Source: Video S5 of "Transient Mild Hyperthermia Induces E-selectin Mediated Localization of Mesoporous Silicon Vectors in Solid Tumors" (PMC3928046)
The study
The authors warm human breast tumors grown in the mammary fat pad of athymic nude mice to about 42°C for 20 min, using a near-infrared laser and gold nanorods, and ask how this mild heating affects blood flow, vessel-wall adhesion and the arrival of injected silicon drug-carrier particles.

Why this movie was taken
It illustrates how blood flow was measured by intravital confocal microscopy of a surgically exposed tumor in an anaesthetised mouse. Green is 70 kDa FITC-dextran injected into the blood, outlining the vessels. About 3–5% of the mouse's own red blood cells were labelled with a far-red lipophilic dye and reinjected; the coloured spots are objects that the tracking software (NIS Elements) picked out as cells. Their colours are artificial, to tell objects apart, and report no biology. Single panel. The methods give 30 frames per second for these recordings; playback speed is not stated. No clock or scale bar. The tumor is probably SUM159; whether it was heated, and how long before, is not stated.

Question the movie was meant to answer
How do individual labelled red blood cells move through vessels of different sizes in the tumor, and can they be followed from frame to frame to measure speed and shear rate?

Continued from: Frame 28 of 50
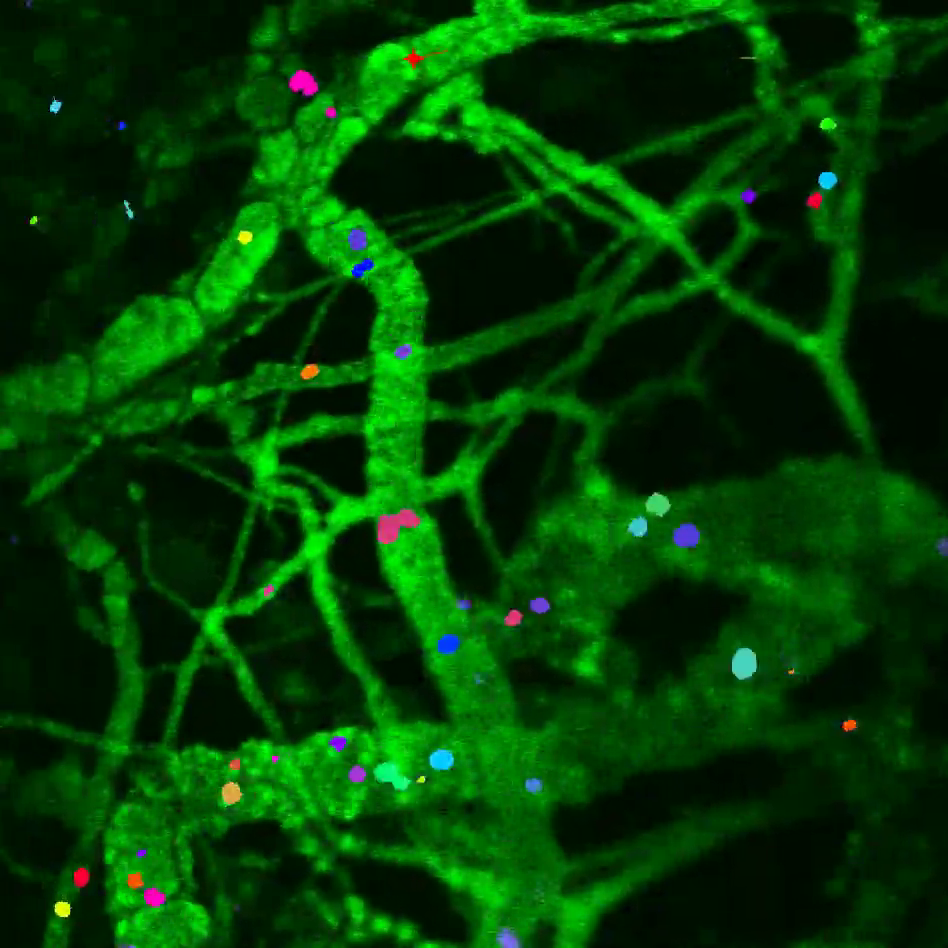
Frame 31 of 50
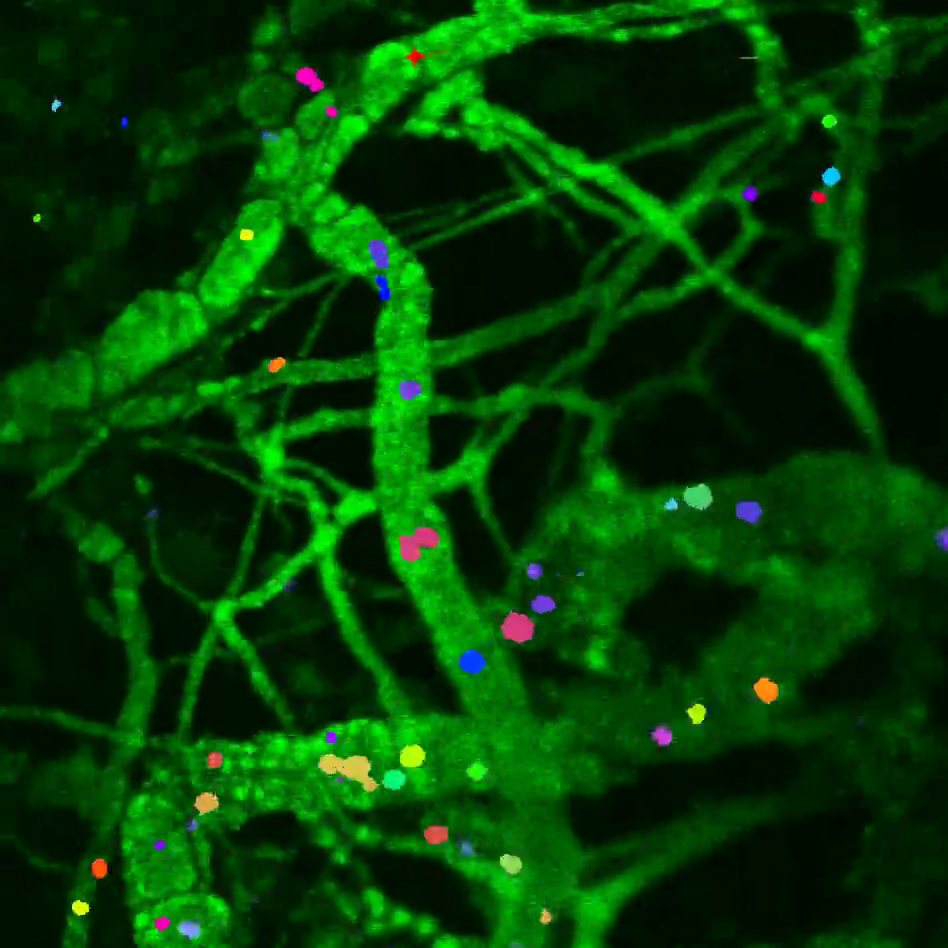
Blood keeps all its routes over the two real steps here (frame 29 repeats frame 28). The loop's feeder becomes clearer: a labelled red cell at the central trunk's right edge probably moves outward into the upper arm's entrance, about twice as fast as adjacent trunk cells. That mismatch favours a vessel crossing beneath, though its label changes at each step.

The trunk pair now descends almost in step, so their shear has weakened. A cell upstream, near the trunk's axis, covers about half again their distance, perhaps because they lie nearer the wall or the trunk widens below.

In the wide vessel, a file of cells moves left at similar speeds, while one just leaving the junction runs faster. The software fuses three into one object, so crowding hides individual speeds.

Below the junction, detections appear in a thin vessel leading leftward. The rising stream may turn into it, so my inferred inflow to the junction is less secure.

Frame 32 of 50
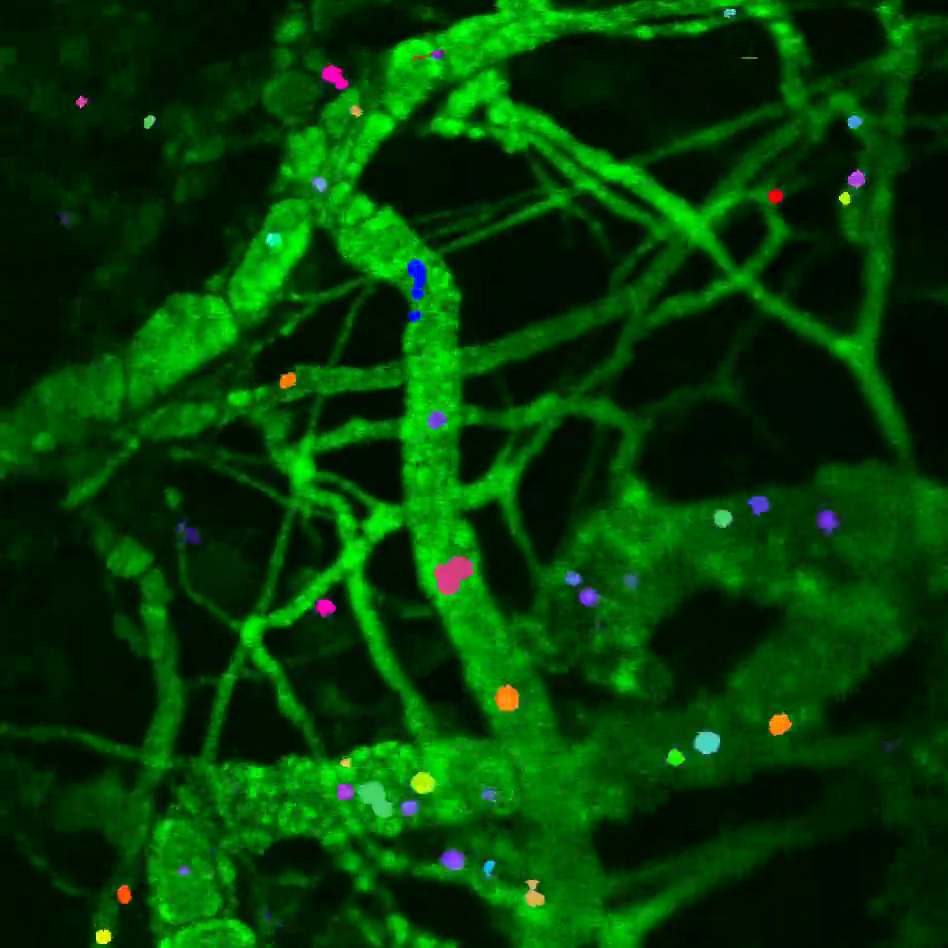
The whole tissue moves farther than most of the blood this time, swinging sideways and, toward the lower vessels, increasingly downward, probably with a breath. Labelled red cells in the wide vessel and the loop's lower arm therefore seem to go rightward, yet against the vessel walls they still flow left. Uncorrected tracks would report reversed flow and the wrong speed, hence the wrong shear.

After that correction, the three visible lower-arm cells keep their spacing and advance only at about central-trunk pace, if I match them correctly. Earlier this stream ran about twice as fast, so it may have slowed briefly; tissue distortion could mimic this. Cells in the mid upper arm still run much faster.

In the trunk, the upstream cell remains slightly ahead in speed, and the pair below stays together. The cell that crossed the trunk continues leftward in its own vessel. The fused file in the wide vessel partly separates, while two new neighbours at the bend merge, so crowding still limits tracking.

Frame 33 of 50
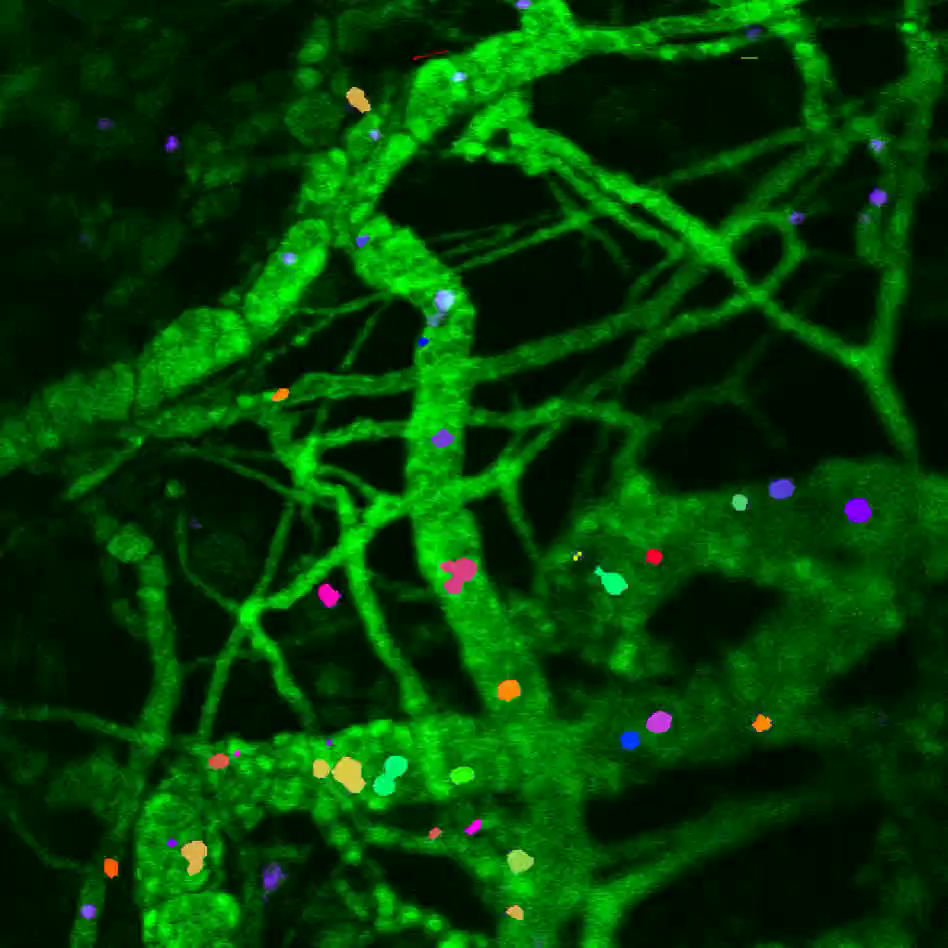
Blood keeps its directions while the tissue recoils: the lower vessels swing back up and left as the upper ones move down and right, probably later in the same breath. The lowest labelled red cell in the central trunk therefore rises slightly in the image, yet against the walls it descends at about the pace of the others, so this is not reversed flow.

The leading two cells in the loop's lower arm now outpace trunk cells by about twofold or more, while the one behind appears to lag. The slowing I suggested last time was thus more likely tissue distortion than a real drop in flow. In the wide vessel, a file of cells moves left almost in step, at roughly trunk speed.

A cell at the upper fork reaches the top of the bend, though its label changes. Its positions over the last few frames line up from the dim vessel beyond the upper-left trunk, at two to three times trunk speed, so the central trunk is probably fed from there. The object in the neighbouring upper-left trunk meanwhile moves only with its walls, as if that vessel lay outside this route. The fused group at the bend separates, while two wide-vessel cells merge into one object.

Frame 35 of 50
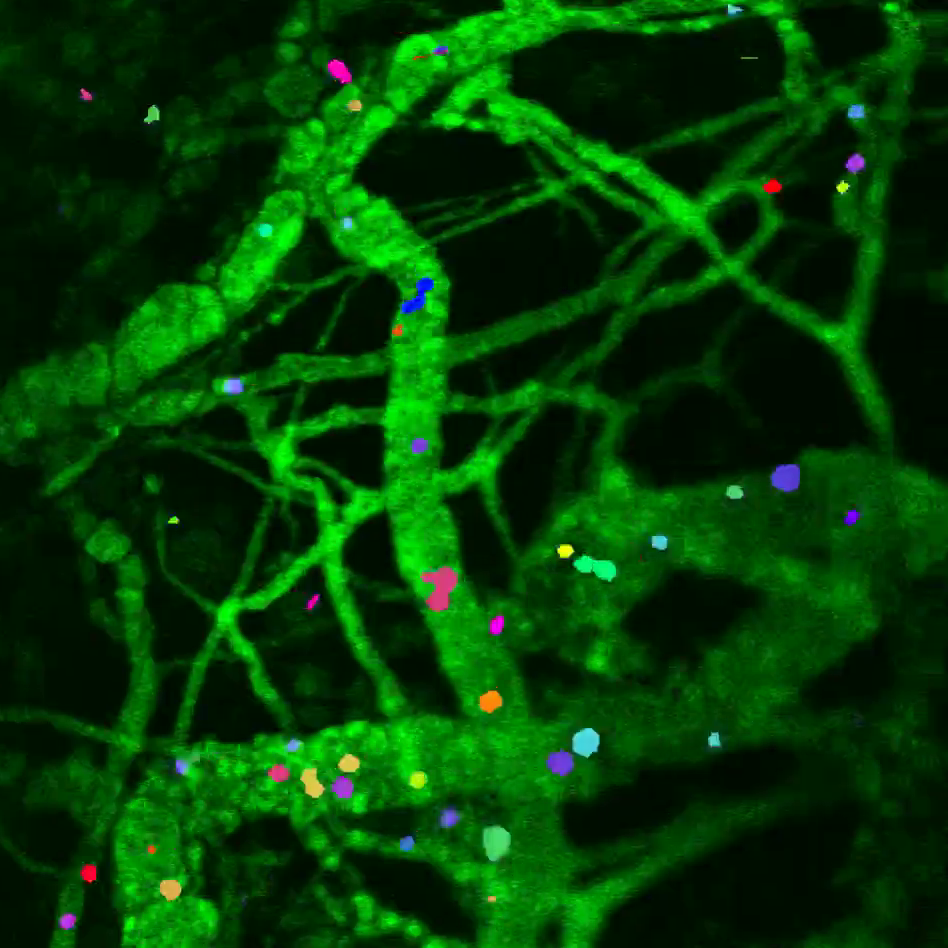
Blood keeps its directions while the tissue swings left and its upper half also rises, so labelled red cells in the upper arm barely move or even drift left in the image, yet run rightward against their walls. There is one real step here (frame 34 repeats frame 33).

Relative to the walls, the lower arm's two leading cells cover over twice the distance of mid-trunk cells as they near the junction, while the rear one again lags. That repeat makes a slower path, perhaps nearer the wall or at another depth, more likely than a tracking error. In the trunk, the cell closest to the junction advances less than those upstream, perhaps where the lumen widens. The wide vessel's file holds roughly mid-trunk speed.

Below the junction, two cells rise while another moves down-left along the thin vessel, so the rising stream persists but its destination stays open. A new cell appears at the trunk's right edge, possibly in the suspected feeder. Objects in the upper-left trunk still follow only the tissue.

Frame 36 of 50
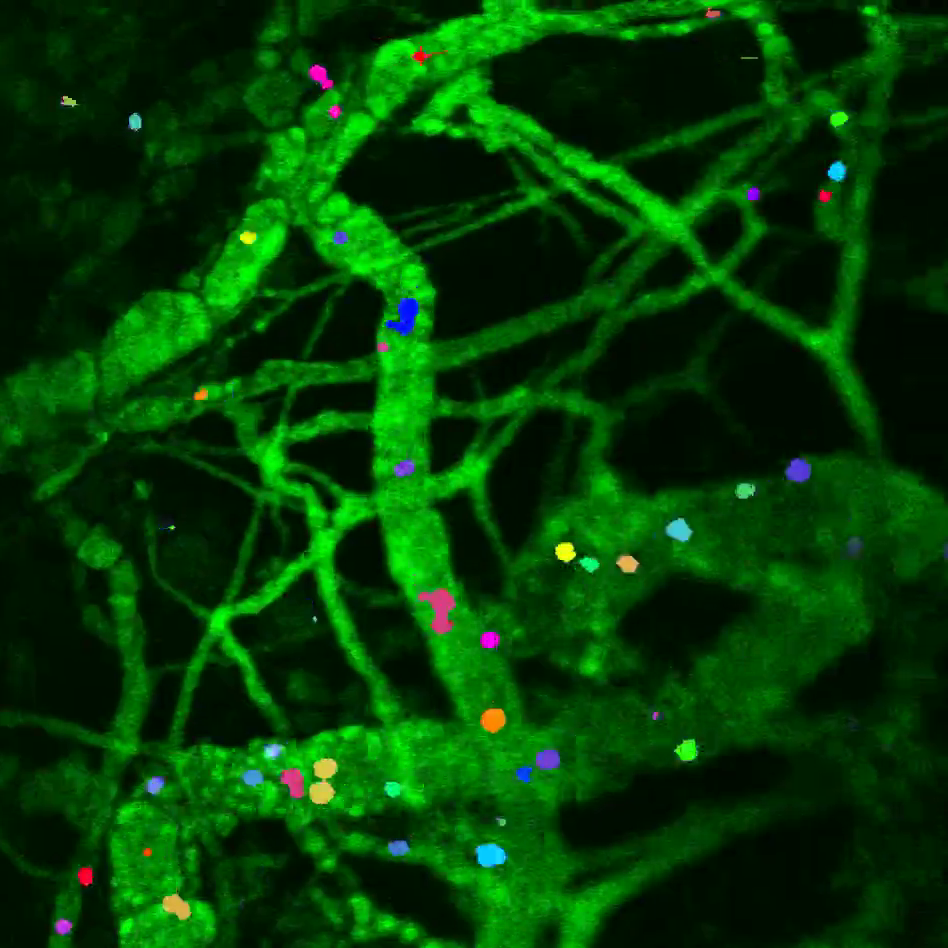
Blood keeps its directions as the tissue swings left and downward, more in the upper vessels than in the lower ones. The central trunk stays sheared: labelled red cells near its axis descend steadily against the walls, while one along the inner wall below the bend covers only a little over half their distance.

The cell at the trunk's right edge, which I placed in a possible feeder, moves down along the wall rather than outward, at about 60% of mid-trunk speed. It is more likely in a slow layer beside the wall, so this step gives no support for that feeder. At the upper arm's entrance, two cells fused in tracking separate because the leader runs about twice as far.

In the lower arm, the leading two cells keep roughly their spacing at about twice trunk speed and the third lags again, supporting a slower path for it over these steps. A label passes back between the leaders, which would understate speed. Below the junction, two cells probably still rise, but large jumps leave their matching uncertain.

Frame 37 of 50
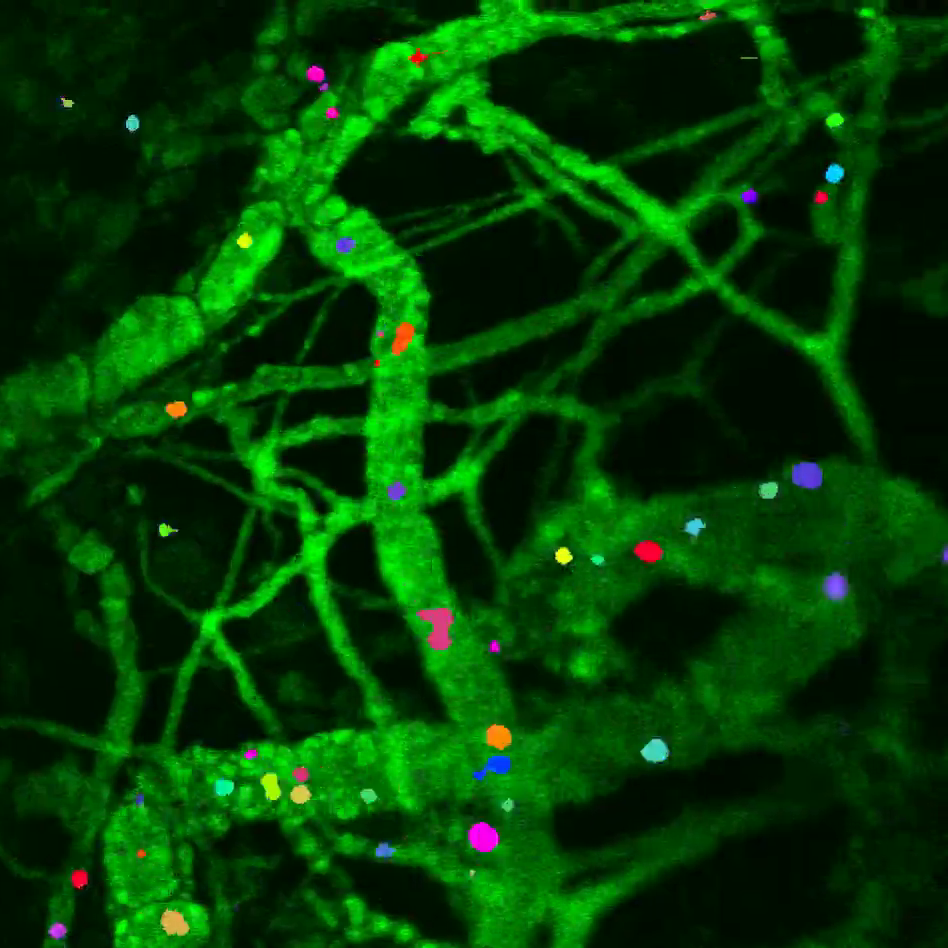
Blood keeps its directions while the tissue again swings left, the lower vessels farther than the upper ones. The loop delivers its leading two labelled red cells into the junction: against the walls the pair runs left at about twice trunk speed and, if matched correctly, keeps nearly the same spacing, though the software now fuses them. The third covers only a little over half their distance, again suggesting a slower path. At the loop's far end, a cell apparently turns quickly into the lower arm.

The central trunk stays fairly even along its axis, but the cell just entering the bend and the one at the trunk's right edge cover about half as much, consistent with slow layers near the wall.

Below the junction, a large cell and probably a small one rise even as the tissue sinks slightly. The small one reaches the wide vessel's lower edge, strengthening the inflow I had called less secure, although overlap in depth remains possible. Cells in the wide vessel still move left nearly in step.

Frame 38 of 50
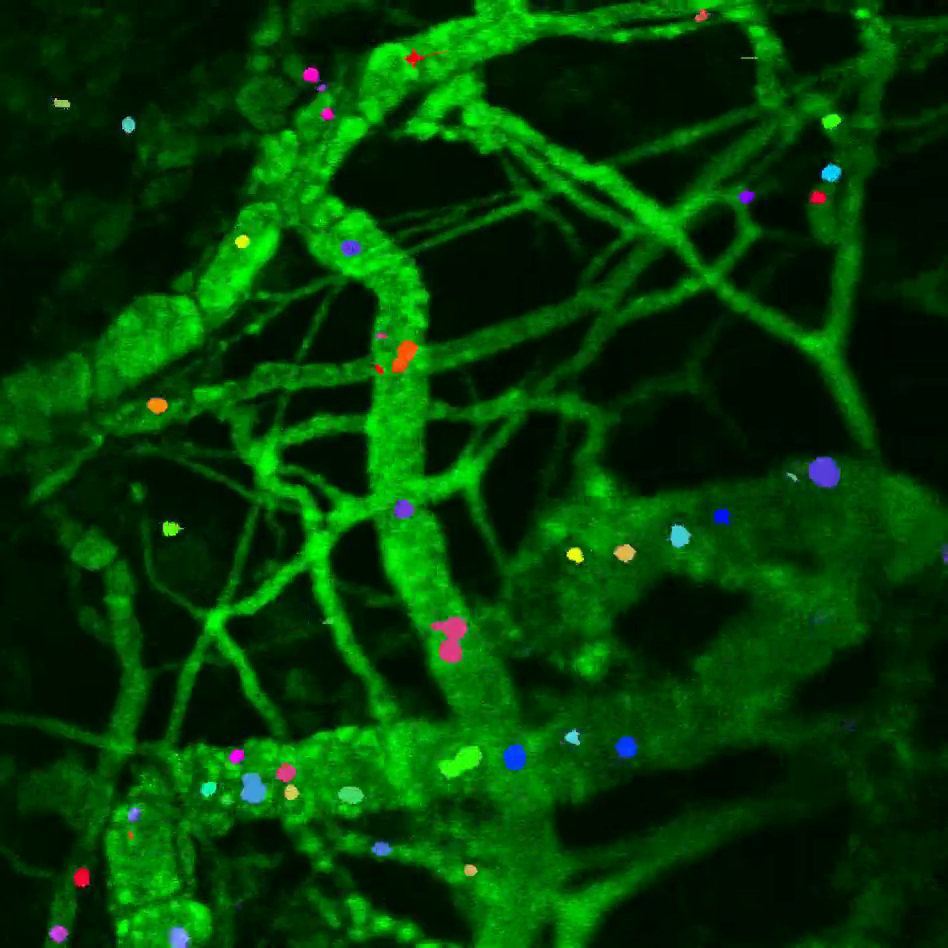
Blood keeps its directions while breathing probably shears the tissue, with the upper vessels still moving left and the lower ones swinging back right. Against the walls, the loop's leading pair of labelled red cells runs leftward past the trunk's foot with its spacing roughly kept, at nearly twice trunk speed. The cell behind, if matched through its label change, now covers about the same distance, so the persistently slower path I proposed looks doubtful; its lag may have been temporary.

The lowest trunk cell does not turn left with them. It continues down and slightly right, passing close behind the pair and across the line the next lower-arm cell is following. Like earlier trunk cells, it seems to be crossing the loop's stream at another depth rather than joining it. In the trunk, a small object along the left wall near the bend barely moves while its neighbours descend steadily, consistent with wall drag or adhesion.

Below the junction, both rising cells vanish without a clear match, so this step cannot confirm the inflow. They may have left focus. The wide vessel's file continues left near trunk pace, with one cell slower.

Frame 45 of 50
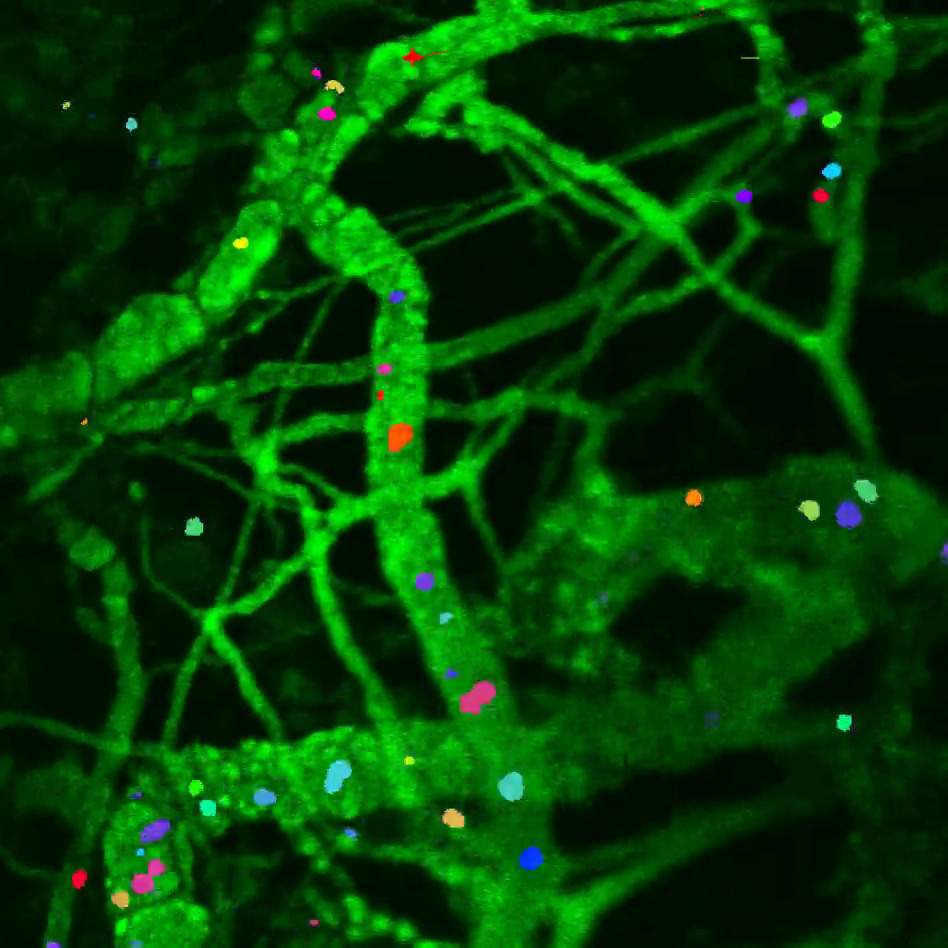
Blood keeps its routes while the tissue stays almost still, so displacements over what look like five real steps need little correction. The central trunk is clearly sheared: two small labelled objects along its left wall cover only about a third to under half the distance of the cell nearer the axis. Both advance, so wall drag now explains the object I thought might be adherent better than firm arrest does. Lower down, the axial member of a fused pair gains on its partner nearer the wall.

The trunk and loop streams cross again without mixing. The lowest trunk cell, followed through its label changes, descends past the wide vessel into the outlet below, speeding up as it crosses, while the next lower-arm cell passes behind it and carries on left at an almost constant pace. The loop's leading pair is already running left along the wide vessel. A separate cell rises steadily to the wide vessel's lower edge, which fits either an inflow there or another overlapping vessel.

Cells from the wide vessel reach the descending limb. At the far upper right, a newly detected cell probably travels down a thin branch at over twice trunk speed.

